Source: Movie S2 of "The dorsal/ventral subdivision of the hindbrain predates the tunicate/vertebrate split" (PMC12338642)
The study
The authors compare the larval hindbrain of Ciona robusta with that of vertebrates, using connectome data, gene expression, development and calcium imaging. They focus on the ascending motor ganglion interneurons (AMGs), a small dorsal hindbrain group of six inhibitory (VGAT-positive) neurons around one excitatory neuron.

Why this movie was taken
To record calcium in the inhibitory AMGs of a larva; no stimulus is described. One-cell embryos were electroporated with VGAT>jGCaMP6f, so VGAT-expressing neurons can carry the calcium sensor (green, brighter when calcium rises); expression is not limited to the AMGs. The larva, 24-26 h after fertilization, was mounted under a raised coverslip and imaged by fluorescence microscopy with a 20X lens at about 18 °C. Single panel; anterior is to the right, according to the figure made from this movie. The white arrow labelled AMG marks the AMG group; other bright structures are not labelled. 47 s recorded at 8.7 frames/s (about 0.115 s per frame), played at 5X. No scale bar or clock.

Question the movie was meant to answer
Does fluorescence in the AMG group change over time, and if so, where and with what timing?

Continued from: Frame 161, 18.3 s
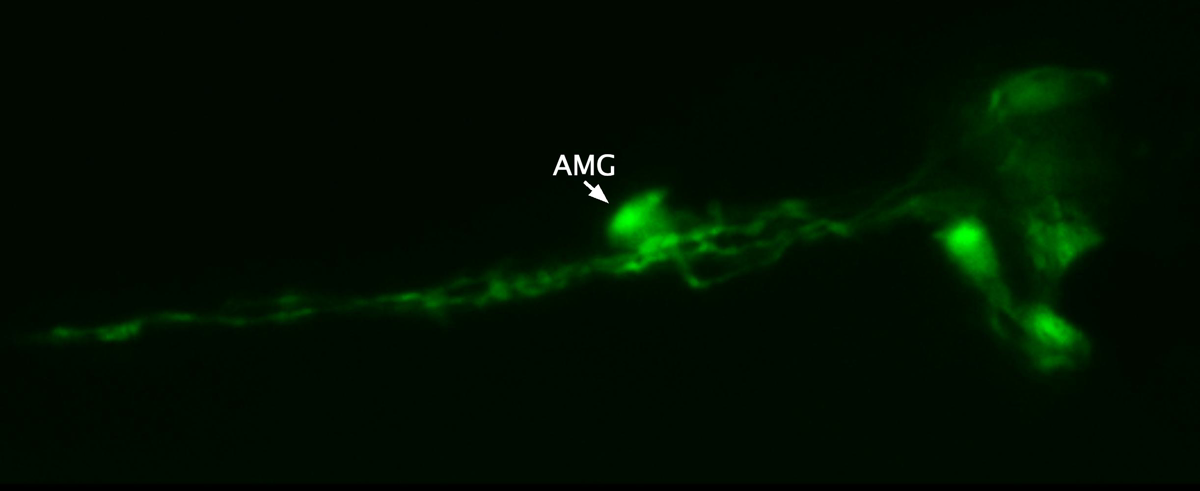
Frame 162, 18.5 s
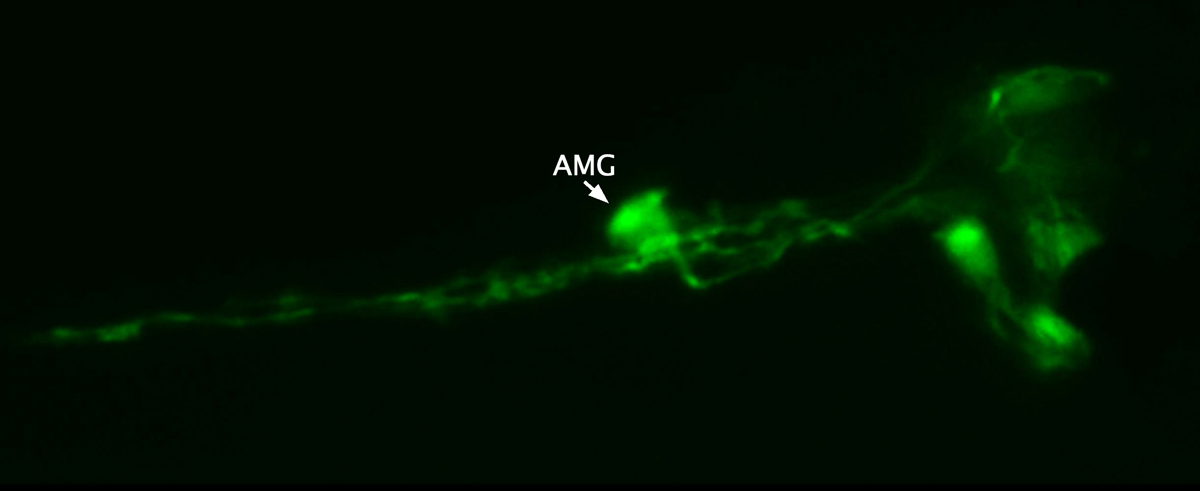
The AMG circuit fires a tenth time, only about 1.5 s after the ninth. Within a single frame interval, calcium rises again in the anterior part of the AMG group, the ventral loop and its forward continuation, the fibre climbing into the brain vesicle, and the dorsal brain process with its ventral side branch. The step is about 60% of the one at 17.0 s. The ventral brain cells and tail neurites barely change, and the posterior soma gains little, so the same selective route is re-used.

The ninth discharge therefore did get a follow-up, later than the 0.8 s seen in the first episode and close to the 1.7 s between 11.3 and 13.1 s. Discharges tend to cluster, with gaps of about 1-2 s inside a bout and about 4-5 s between bouts. Because the circuit can refire after 0.8-1.5 s, the longer lulls are not a fixed recovery time. They more likely reflect missing upstream drive or slow changes in AMG excitability, which this recording cannot separate.

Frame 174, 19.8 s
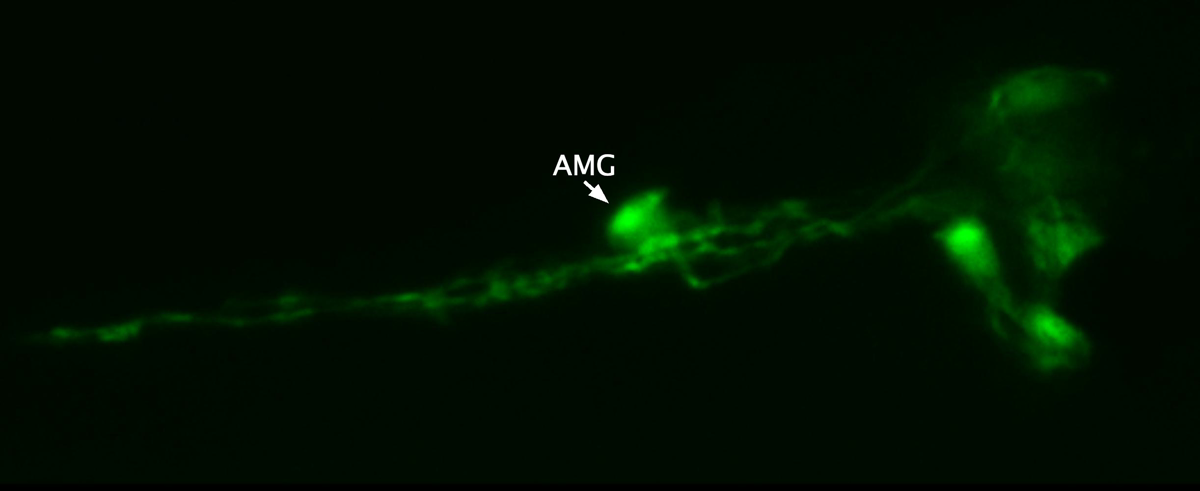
The AMG circuit stops firing again after its tenth discharge, and calcium is cleared along the whole active route. The dorsal brain process and its ventral side branch lose much of their signal by about 18.9 s. The ventral loop and its forward continuation thin out over the same period, then fade more slowly to 19.8 s, when the fibre climbing into the brain vesicle is also faint. The anterior part of the AMG group dims as well, although the bright posterior soma overlapping it could mask part of the change.

No new rise appears in these 1.3 s, so the ninth and tenth discharges form a pair so far. The tenth decays much like the ninth despite following it closely, so calcium clearance was not obviously overloaded. That fits the view that repeated discharges, not saturated buffers, drew out the signal after 4.7 s. The ventral brain cells and tail neurites remain nearly steady.

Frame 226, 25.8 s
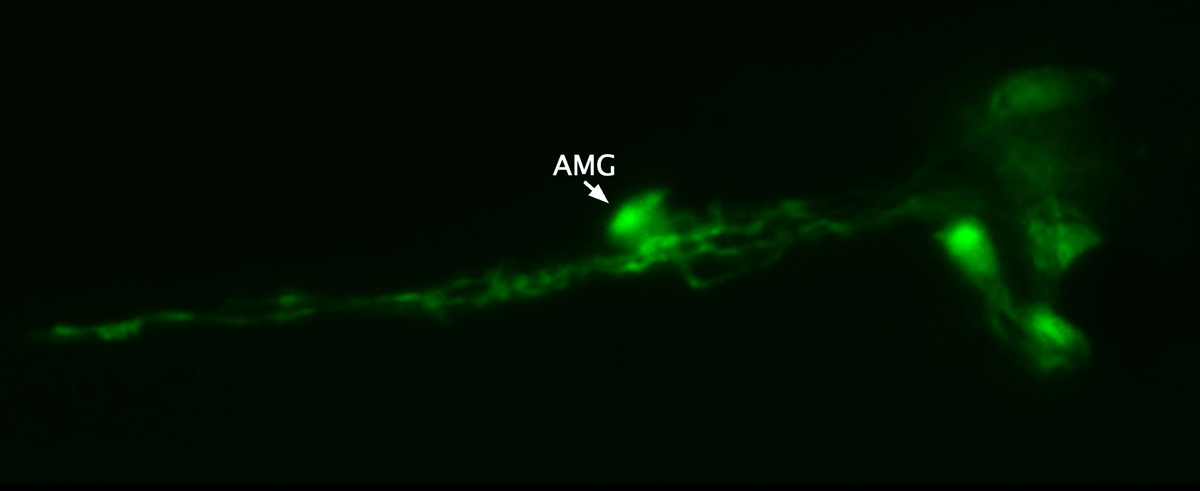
The AMG circuit rests for about 4.5 s, then fires an eleventh time. Calcium keeps draining from the ventral loop, mostly by 21.8 s, while the fibre climbing into the brain vesicle and the dorsal brain process fade toward their resting level. At 22.9 s, within one frame interval, the anterior AMG soma gains about 35%, the ventral loop about 30% and the dorsal brain process nearly half, with the climbing fibre and the ventral side branch lit as before. The ventral brain cells and tail neurites do not share it.

More than half of this rise is gone by 23.6 s, and the route is close to rest by 25.8 s. No follow-up comes in the remaining 2.9 s, so this discharge stands alone so far, unlike the pairs at 11.3 and 17.0 s. Its step is about half that at 17.0 s, which suggests fewer spikes, although a slight change of focus could also lower it.

Clustered discharges separated by variable rests still fit, whether set by upstream input or by AMG excitability, and a bout may contain only one.

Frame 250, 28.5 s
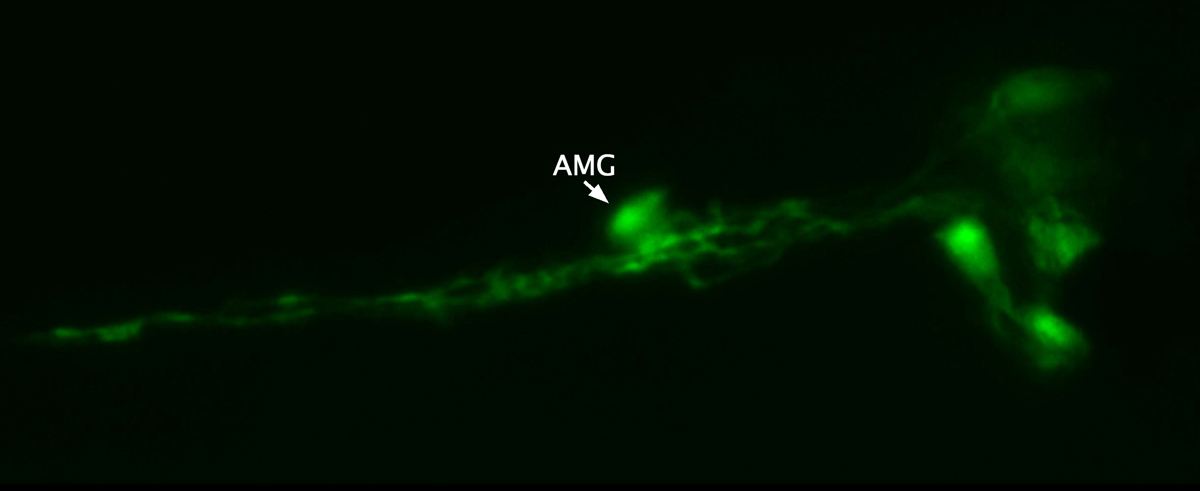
The AMG circuit stays at rest; the lull since its eleventh discharge now lasts 5.6 s, the longest so far. The ventral loop and dorsal brain process hold close to their resting level, and the anterior AMG soma dims slightly. The posterior AMG soma loses nearly a tenth of its brightness over these seconds, slowly and without any matching event in the loop. Calcium in that soma may be settling after the earlier bouts, but a slow loss of focus would look the same.

At 28.5 s a different set of structures gains very slightly and together: the body of the dorsal-most brain structure, a thin strand passing beneath the AMG base, and neurites far back in the tail. The AMG somata do not share it, and the fine dorsal brain process and ventral loop gain little, so this is not an AMG discharge like the earlier ones. Another VGAT neuron may be starting to fire; a small movement through focus remains possible at this size.

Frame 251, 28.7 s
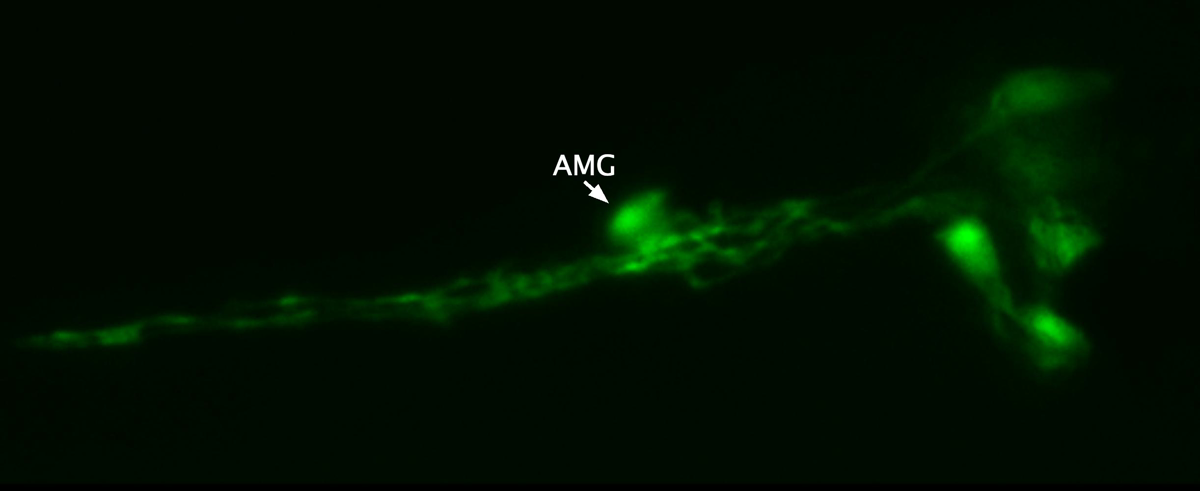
A different VGAT neuron fires, and the AMGs do not join it. In one frame interval the body of the dorsal-most brain structure brightens by about 13%, and a thin strand leading back from it, passing beneath the AMG base, brightens by about 40%. The same strand continues as one beaded neurite along the tail and gains nearly as much at its far end. The anterior AMG soma stays flat and the fine dorsal brain process barely moves. Soma and neurite together fit a brain neuron with a long descending axon.

Other work places the VGAT-expressing eminens cells as a dorsal cap on the brain vesicle (PMC11419600) and names them, with the AMGs, as primary relays for the peripheral nervous system (PMC6499539). This is therefore probably an eminens cell, with output running back to the motor ganglion and tail, opposite to the AMG route. The tail strand is the one that gained faintly at 0.7, 4.8 and 17.0 s.

The tail also shifts slightly, perhaps from a weak contraction, but the brain and motor ganglion hardly move, so focus alone cannot explain a rise confined to one cell and its axon.

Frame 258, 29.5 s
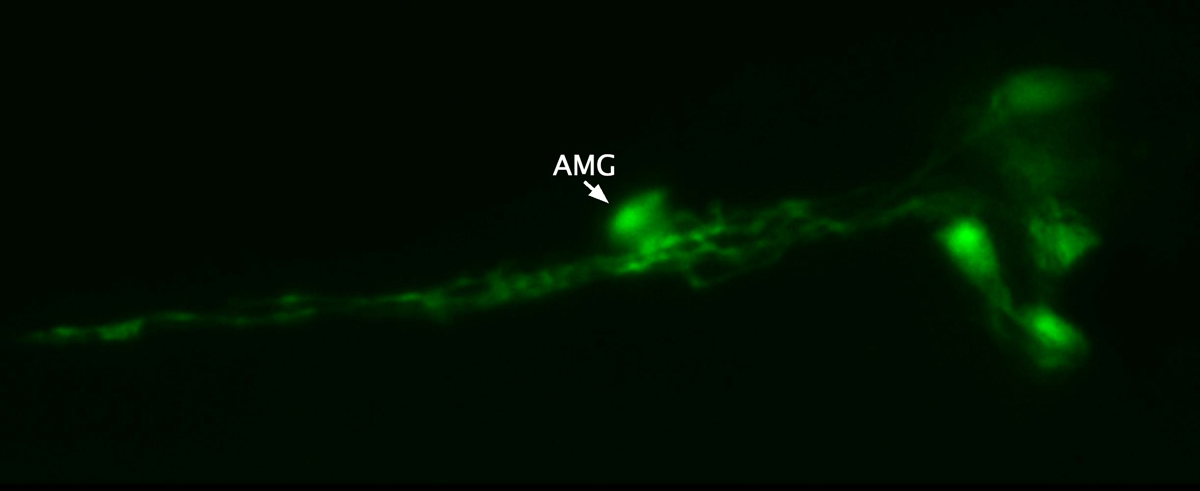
The descending brain neuron's calcium peaks at about 28.8 s and is then cleared. The body of the dorsal brain structure, the strand beneath the AMG base and the beaded neurite in the tail all fall together, and well over half of the rise is gone from the strand by 29.5 s, a little less from the cell body. A decay of roughly 0.7-0.9 s, shared by soma and axon, is what calcium clearance after a short burst would give. The tail's small shift had already largely reversed within a frame or two, so movement cannot account for the slower fade.

The AMG circuit fires no discharge over these 0.8 s: the anterior AMG soma, ventral loop and fine dorsal brain process show no joint rise of their own, and the ventral brain cells hold steady. The neuron that fired and the AMGs can therefore be active separately. If it is a VGAT eminens cell, its partners in the motor ganglion and tail probably received a brief inhibitory pulse while AMG inhibition of the brain stayed weak.

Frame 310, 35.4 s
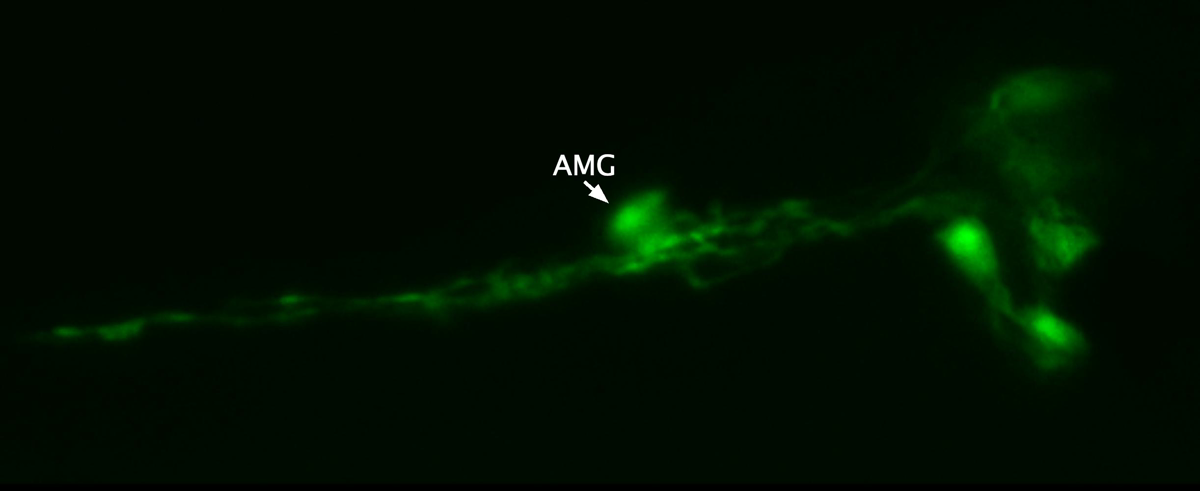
The AMG circuit ends its longest lull, about 10 s, with two weak discharges. The descending neuron's calcium has drained by about 31 s and that cell does not fire again here. At 33.2 s the AMG route brightens within one frame interval: the dorsal brain process by about a third, the anterior AMG soma and ventral loop by about 15%. At 34.5 s it does so again, a little more strongly, and by 35.4 s much of that second rise has faded. The ventral brain cells and the descending tail strand do not take part.

These are the twelfth and thirteenth discharges, 1.3 s apart, so the habit of pairing survives the long rest. Each is only a quarter to a third of the step at 17.0 s. Fewer spikes per discharge would explain this, but the field has also drifted slightly and fluorescence has declined, so part of the loss may be optical.

Upstream drive or AMG excitability probably fell during the lull, leaving the brain targets with little of this phasic inhibition, but it did not stop.

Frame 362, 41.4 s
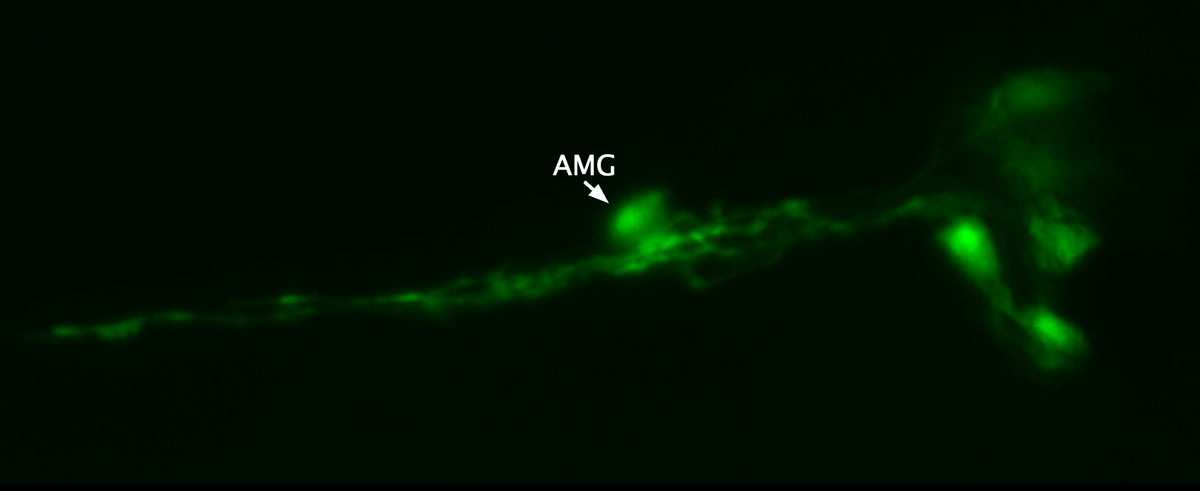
The AMG circuit fires a fourteenth time, 3.9 s after the previous discharge. The route is at rest at 37.4 s. At 38.4 s, almost entirely within one frame interval, calcium rises together in the anterior AMG soma, the ventral loop and its forward continuation, the fibre climbing into the brain vesicle, and the dorsal brain process with its ventral side branch. The soma gains about a quarter, the loop a third and the brain process more than half. The ventral brain cells and tail neurites hold steady, so movement or focus cannot explain it.

More than half of the rise is gone about 0.6 s later, and the route is near baseline by 41.4 s, which fits a single spike or short burst. No follow-up comes, so this discharge stands alone like the one at 22.9 s. It is larger than the pair at 33.2 and 34.5 s.

The same route responds each time, so its wiring, excitability and sensor are intact. Sparse, irregular upstream input or an occasional intrinsic discharge would both fit.

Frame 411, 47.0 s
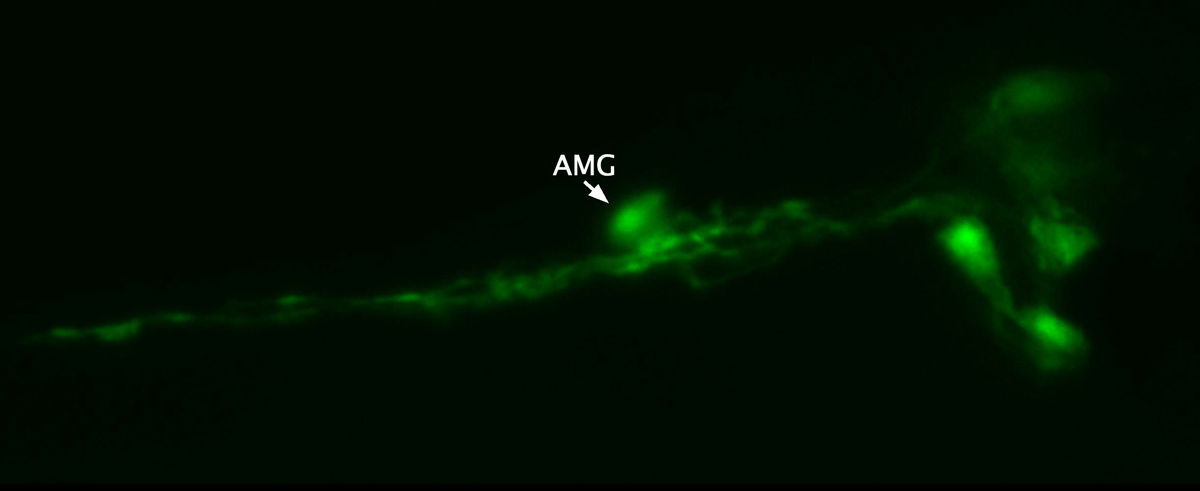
The AMG circuit stays quiet to the end of the recording, while the last calcium from the fourteenth discharge drains away. The ventral loop, the fibre climbing into the brain vesicle, the AMG somata and the dorsal brain process settle to a flat level, and no joint rise appears. That makes more than 8 s without another, so the discharge at 38.4 s stood alone.

Over 47 s, this group therefore showed fourteen calcium rises without a described stimulus, eleven by 23 s and three between 33 and 38.5 s, besides a weak stir at 11.0 s. Each involved the anterior AMG soma and the same route to the brain. A separate descending brain neuron fired once clearly, at 28.7 s. The ventral brain cells showed no events but lost about 15% of their brightness over the recording, probably through bleaching or drift, so the smaller later rises may be partly optical. The pattern fits intermittent, phasic inhibition sent forward by one or a few AMGs. Overlapping somata and probably mosaic sensor expression leave open how many cells fire, and whether the drive is intrinsic or comes from upstream neurons.

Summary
The inhibitory AMGs sit dorsally in the motor ganglion; connectome work shows that AMG5 relays peripheral input to the others, which project to motor ganglion neurons and to relay neurons in the brain (PMC6499539). In this larva, one or a few of them probably fire in brief, irregular discharges. jGCaMP6f reports fourteen calcium rises, starting near 0.3, 1.2, 2.75, 4.5, 5.6, 6.8, 11.3, 13.1, 17.0, 18.5, 22.9, 33.2, 34.5 and 38.4 s. Each involves the anterior AMG soma, a neurite looping ventrally from its base, a fibre climbing into the brain vesicle, and a fine process along the dorsal brain structure.

Most rises appear along the whole route within one frame interval, which requires electrical spread; those at 0.3 and 4.5 s climb over several frames, as a train of spikes would. After most of the isolated discharges, more than half of the rise is gone in about 0.6 s. The long signal after 4.5 s contained at least two further discharges. The ventral brain cells show no events. At 28.7 s a different VGAT neuron, probably an eminens cell, fires along an axon running from the dorsal brain back through the motor ganglion into the tail, without the AMGs.

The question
Yes, fluorescence in the AMG group changes, most clearly in its anterior part and connected neurites. The timing is irregular: gaps of about 1-2 s within bouts, about 4-5 s between most bouts, and one lull of about 10 s, giving roughly 0.3 per second overall. The 4.7, 11.3, 17.0 and 18.5 s frames show rises; 17.5 s catches one decaying, and 47.0 s shows rest.

The movie answers clearly that activity occurs and when, but only partly where. Somata overlap, so I cannot say how many AMGs fire or in what order. It does not show whether the drive is intrinsic or upstream, or which way spikes travel, although no brain cell body brightens comparably with the AMG route.

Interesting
1. Two opposite VGAT pathways appear: an AMG route to the brain and a descending one to the tail. The descending strand also gains faintly at 0.7, 4.8 and 17.0 s, during strong AMG discharges, yet fires alone at 28.7 s. They may share some drive. I am fairly sure of the two routes, less sure of the eminens identity. Labelling single cells and imaging both after touch would test this.

2. Discharges cluster, often in pairs 0.8 to 1.7 s apart. This could reflect bursty sensory input or changing AMG excitability. With fourteen events from one larva, I am unsure. Longer recordings, with synaptic transmission blocked or sensory neurons silenced, would separate these.

3. The posterior AMG soma brightens by about 15% over the first 20 s, then falls below its starting level by the end, while the ventral brain cells decline gradually overall. Calcium may stay raised during active periods, through sparse firing or slow extrusion. I am fairly unsure, because focus drifts. Ratiometric imaging with a calcium-insensitive marker would test it.

